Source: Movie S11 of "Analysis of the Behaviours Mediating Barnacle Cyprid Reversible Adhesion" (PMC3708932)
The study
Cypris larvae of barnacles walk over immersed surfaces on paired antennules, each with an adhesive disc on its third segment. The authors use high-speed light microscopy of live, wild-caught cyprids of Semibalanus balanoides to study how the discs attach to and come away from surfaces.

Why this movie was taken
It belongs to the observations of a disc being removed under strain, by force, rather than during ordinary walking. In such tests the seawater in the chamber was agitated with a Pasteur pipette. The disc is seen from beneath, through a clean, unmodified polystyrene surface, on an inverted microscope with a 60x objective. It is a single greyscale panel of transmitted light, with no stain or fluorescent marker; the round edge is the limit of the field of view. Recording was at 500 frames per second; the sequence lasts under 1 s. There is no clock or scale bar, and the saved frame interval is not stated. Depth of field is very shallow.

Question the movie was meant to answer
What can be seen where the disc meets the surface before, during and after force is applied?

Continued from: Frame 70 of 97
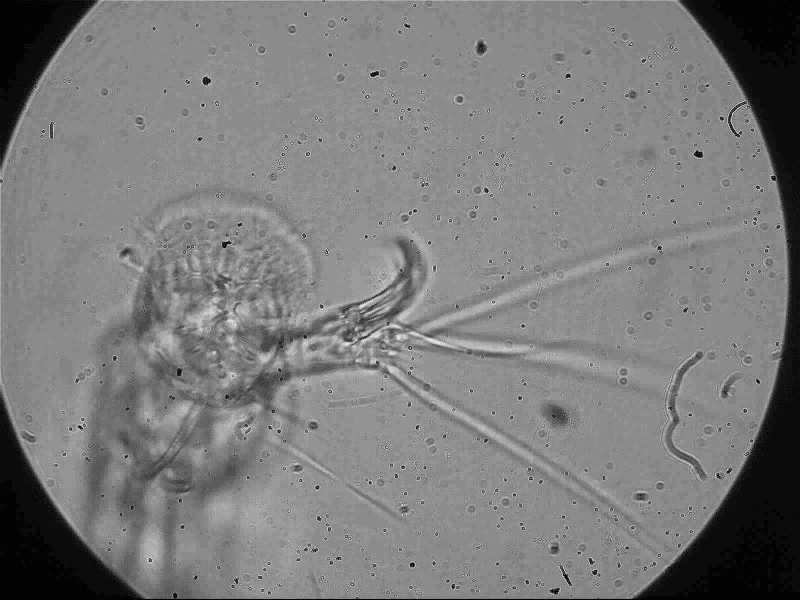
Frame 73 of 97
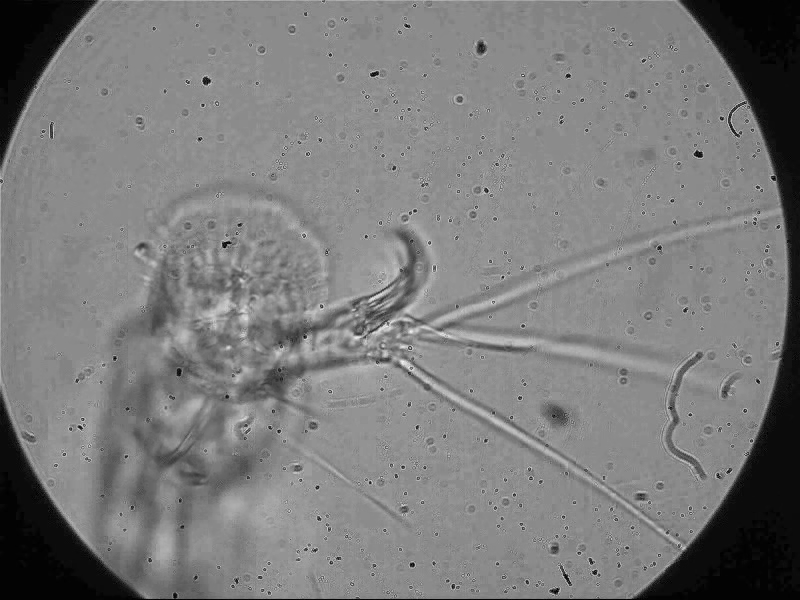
The cyprid's disc now travels with the rest of the antennule, so its contact probably offers little resistance to sideways movement. The sole, the flanking stalked seta and the blurred limb behind it move by similar amounts past fixed particles, toward the fourth segment's side and slightly toward the far side. The steps are fairly even. A firmly held sole should lag behind the limb and deform; sliding on a thin secretion or skimming just above the plastic now looks likelier than shear over a strong bond, though weak residual contact could remain.

The stippled field and body-side rim soften further, consistent with continued lifting or tilting. Meanwhile the fourth segment's long setae sharpen as its hinge blurs, and its stout setae advance less than the disc, so the segment is probably still rolling relative to it. The fine third-segment seta is carried along, its base fading from focus. No threads or footprint are discernible, but unstained secretion could escape detection.

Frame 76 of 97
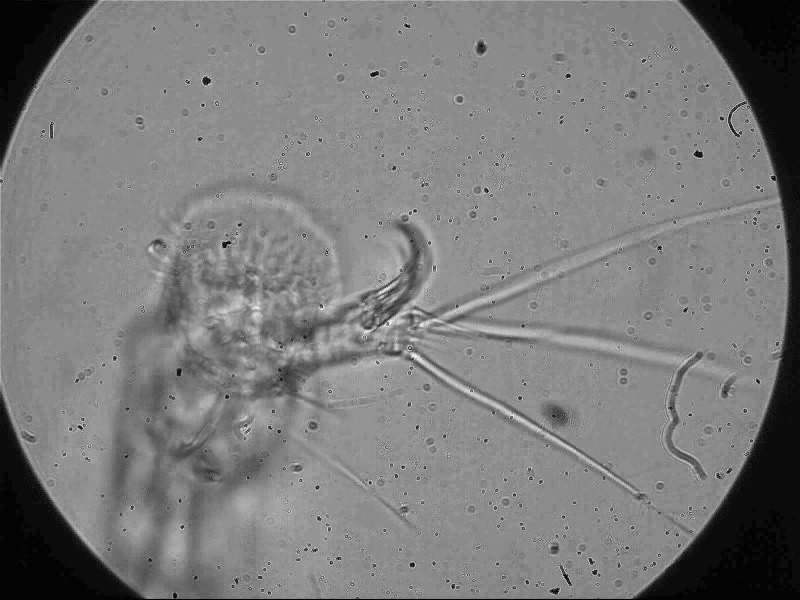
The cyprid's disc keeps sliding or skimming with its antennule, which supports the earlier reading that little now resists its sideways movement. Sole, flanking stalked seta and the blurred limb behind all advance by about the same amount, toward the fourth segment's side, near the fastest pace seen since the antennule began to swing across and without a jump or recoil. The stippled, villus-like field coarsens and softens while its thin border remains, so the sole is probably still rising or tilting rather than stretching over a strong bond. A thin secretion layer could still link it to the plastic.

The fourth segment is carried along and pivots slightly farther outward, its long setae turning with it. The fine third-segment seta has nearly ended its opposite swing: its tip moves the same way as the limb but only about half as far. That fits a slender, flexible hair trailing from a moving base better than a separate current, although its faded root makes this uncertain. No threads or footprint are discernible in the vacated strip.

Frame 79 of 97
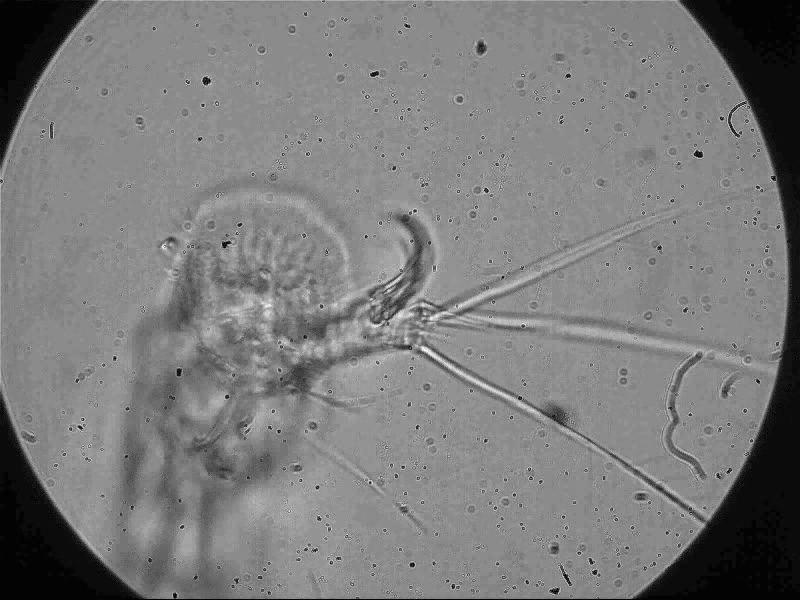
The cyprid's disc goes on sliding or skimming with its antennule, only a little slower, still with no sign of an anchor holding it back. The sole, its flanking stalked seta and the blurred limb all advance together toward the fourth segment's side. The villus-like field softens further from stipple into coarse, radiating streaks, and its border loses crispness, which fits continued lifting or tilting. A thin secretion layer, or light contact at the far edge, could still be present.

The fourth segment rides along while its setae change depth: the outer part of one long seta sharpens as the tip of another fades, and the stout setae's tips stay almost put while their bases advance. A slow roll of the segment is the likeliest cause, whether from drag or muscle. The fine third-segment seta now travels with the limb, tip included, which agrees with passive trailing. No threads or footprint are discernible behind the disc.

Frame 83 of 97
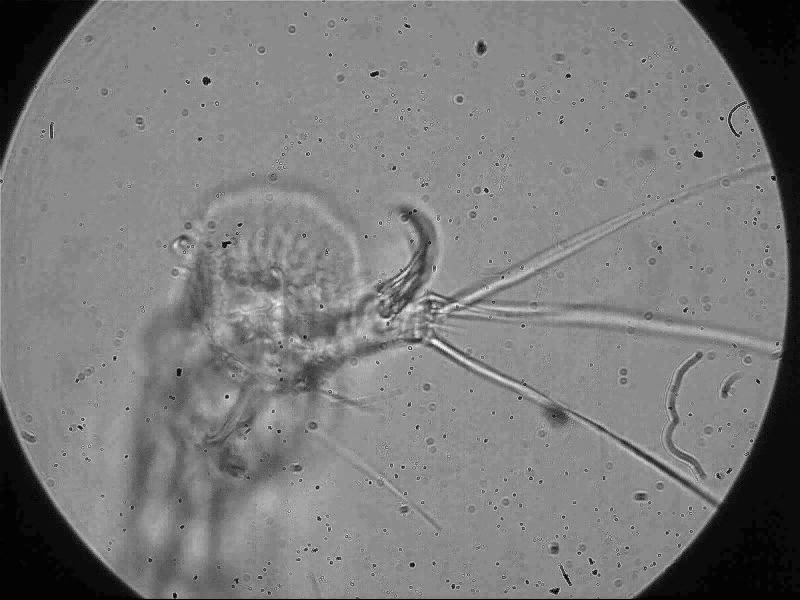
The cyprid's disc is still carried along with its antennule, but the whole appendage is now slowing, to a little over half its fastest pace. The sole's border, the flanking stalked seta and the blurred limb all slow together, so the push behind the limb is probably fading, or its own hinges are limiting it; an anchor under the disc should make the sole lag behind the limb, and it does not. The radiating streaks on the sole keep their form and do not blur further, so the lifting or tilting inferred earlier has probably slowed too. The disc is now mostly translating close to the surface, either skimming or sliding on a thin secretion layer.

The fourth segment is not only carried along. Its long setae turn together toward the disc's far side, and the outer part of one sharpens, so the segment is probably still pivoting and tilting slightly, by drag or muscle. A short hair at its base straightens from a bow, through either elastic recovery or a changed viewing angle. The fine third-segment seta simply travels with the limb. No threads or footprint are discernible.

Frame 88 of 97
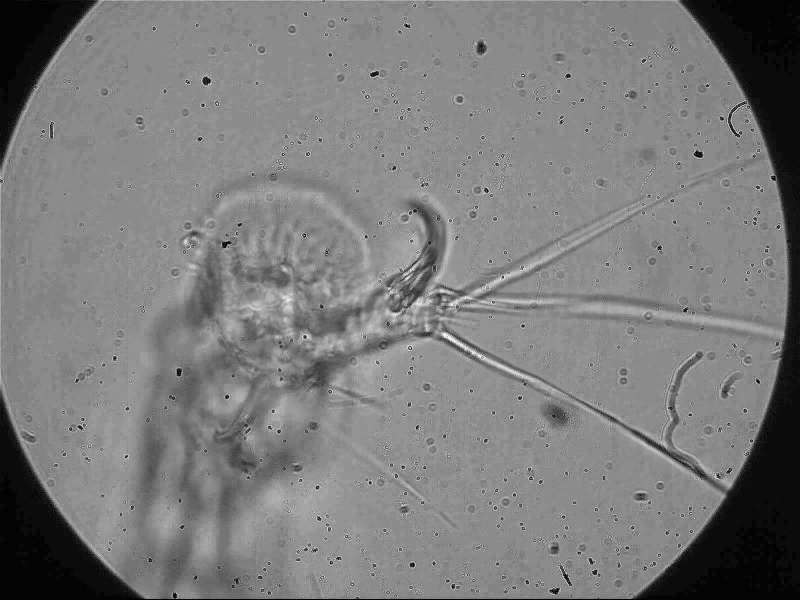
The cyprid's disc keeps being carried toward the fourth segment's side, now also edging slightly toward the far side, while the antennule goes on slowing to roughly a third of its fastest pace. The sole's border, the flanking stalked seta and the limb behind advance by similar, shrinking steps. Because disc and limb slow together and neither springs back, a fading push or the limb's own stiffness explains this better than the sole gripping again. The radiating streaks persist and the central folds keep their arrangement, so the sole is neither stretching over an anchor nor tilting much further. Skimming close to the plastic, or sliding on a thin secretion layer, still fits best.

The fourth segment goes slightly farther toward the far side than the disc does, so a little pivot at its hinge probably adds to the shared movement. The fine third-segment seta still travels with the limb. No threads or footprint are discernible in the vacated strip.

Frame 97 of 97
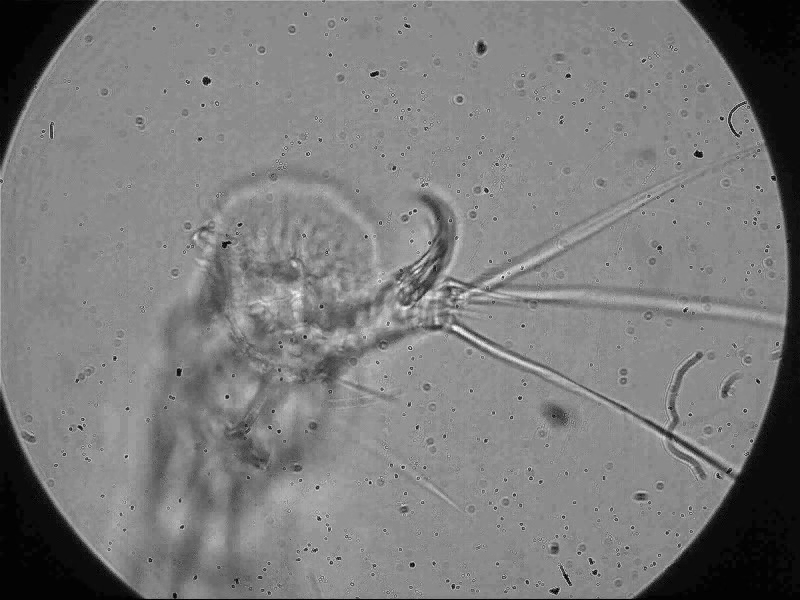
The cyprid's disc and antennule coast nearly to rest as the movie ends. Sole border, flanking stalked seta and limb still edge toward the fourth segment's side and slightly toward the far side, but by now at about a fifth of their fastest pace, and without recoil. They slow together, so the drive on the limb has probably faded rather than the disc having caught; nothing shows it gripping again, and nothing shows it being pulled clear of view.

The fourth segment moves only slightly farther than the disc, so its own pivot has almost stopped. The far border stays soft and the radiating streaks keep their form, so the sole has probably settled at a steady height and tilt, close to but not demonstrably touching the plastic. A rod-like seta crossing the limb, seen since before the tip, remains clear.

Overall, this antennule was drawn slowly toward the body while the disc's far edge gave way mainly sideways, then jerked back and tipped at once, and afterwards disc and limb moved off together and slowed. The jerk is the likeliest point of release. No stretched threads or clear footprint appeared, but the moment of final separation and any invisible secretion remain unresolved.

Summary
A cyprid's antennular disc combines a secretion-wetted villous sole, edged by a velum, with a compliant bell-shaped segment and a hinged, sensory fourth segment. Here it gave way slowly, jerked back, then moved off with its limb. All times are frame numbers within a sequence under 1 s. In frames 1–13 the disc held its place while the fourth segment swung by about 25°. From about frame 13 to 53 the limb was drawn toward the body by roughly a quarter of the disc's width. The faint velum-like border held until about frame 22–27, then slipped or sheared sideways by about a sixth of a width without following bodyward, and the segment turned slightly. The fourth segment had pivoted through nearly a right angle by frame 53, without returning. At frames 53–55 the antennule abruptly reversed direction and the third segment tipped, bringing a stippled, probably villous field with a thin border into focus. Disc and limb then travelled toward the far side (frames 55–66), swung across faster from about frame 69 to 77, and slowed to about a fifth of peak speed by frame 97. Because the early folded structure is probably segment wall rather than sole, firm attachment at the start is inferred only from the border's resistance. Drag probably drove the movement, but muscle could have contributed.

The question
Partly answered. Before loading (frames 1–13), the movie shows a stationary disc but no directly visible adhesive joint. Under probable load (frames 13–53), it shows the limb yielding over a border that first stays put and then creeps, consistent with a compliant segment over a slowly shearing contact. The reversal and tip at frames 53–55 are the best candidate for release; a reversal of load could look the same. Afterwards, the disc moves with its limb, without stretched threads or a clear footprint. The small particles, the curled filament, the faint paired lines and a bright patch uncovered behind the disc lie in the optical path, because they recur in the same places in other recordings of the study. They are not residue and cannot report focus or height. The pull itself is not visible, the instant of separation is unresolved, and thin unstained secretion could be missed.

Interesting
First, the limb moved bodyward while the far border did not follow (frames 13–53). The compliant third segment may absorb pull before it reaches the edge of the sole, and the first slip was sideways. I am moderately sure of the movements, though the blurred border limits precision. Side views with a calibrated force would test this.

Second, the reversal at frames 53–55 was several times faster than the creep before it, and the body-side rim moved farther than the limb. This suggests stored elastic strain released as contact failed. Confidence is low, because tilt exaggerates the rim's jump and reversed flow could drive it. Interference reflection microscopy with tracer particles, followed by footprint staining, would separate the two.

Third, the stout setae of the fourth segment changed from a nearly straight bundle (frame 37) to a hook (frames 59–97), while the long setae stayed comparatively straight. They may differ in stiffness and therefore in the flow or contact they sense. A fine third-segment seta bowed beneath the fourth segment, then straightened (frames 53–70), as an elastic hair would. I am moderately sure of the shape changes, though rolling exaggerates them. Calibrated flow, side views and nerve recordings could test this.

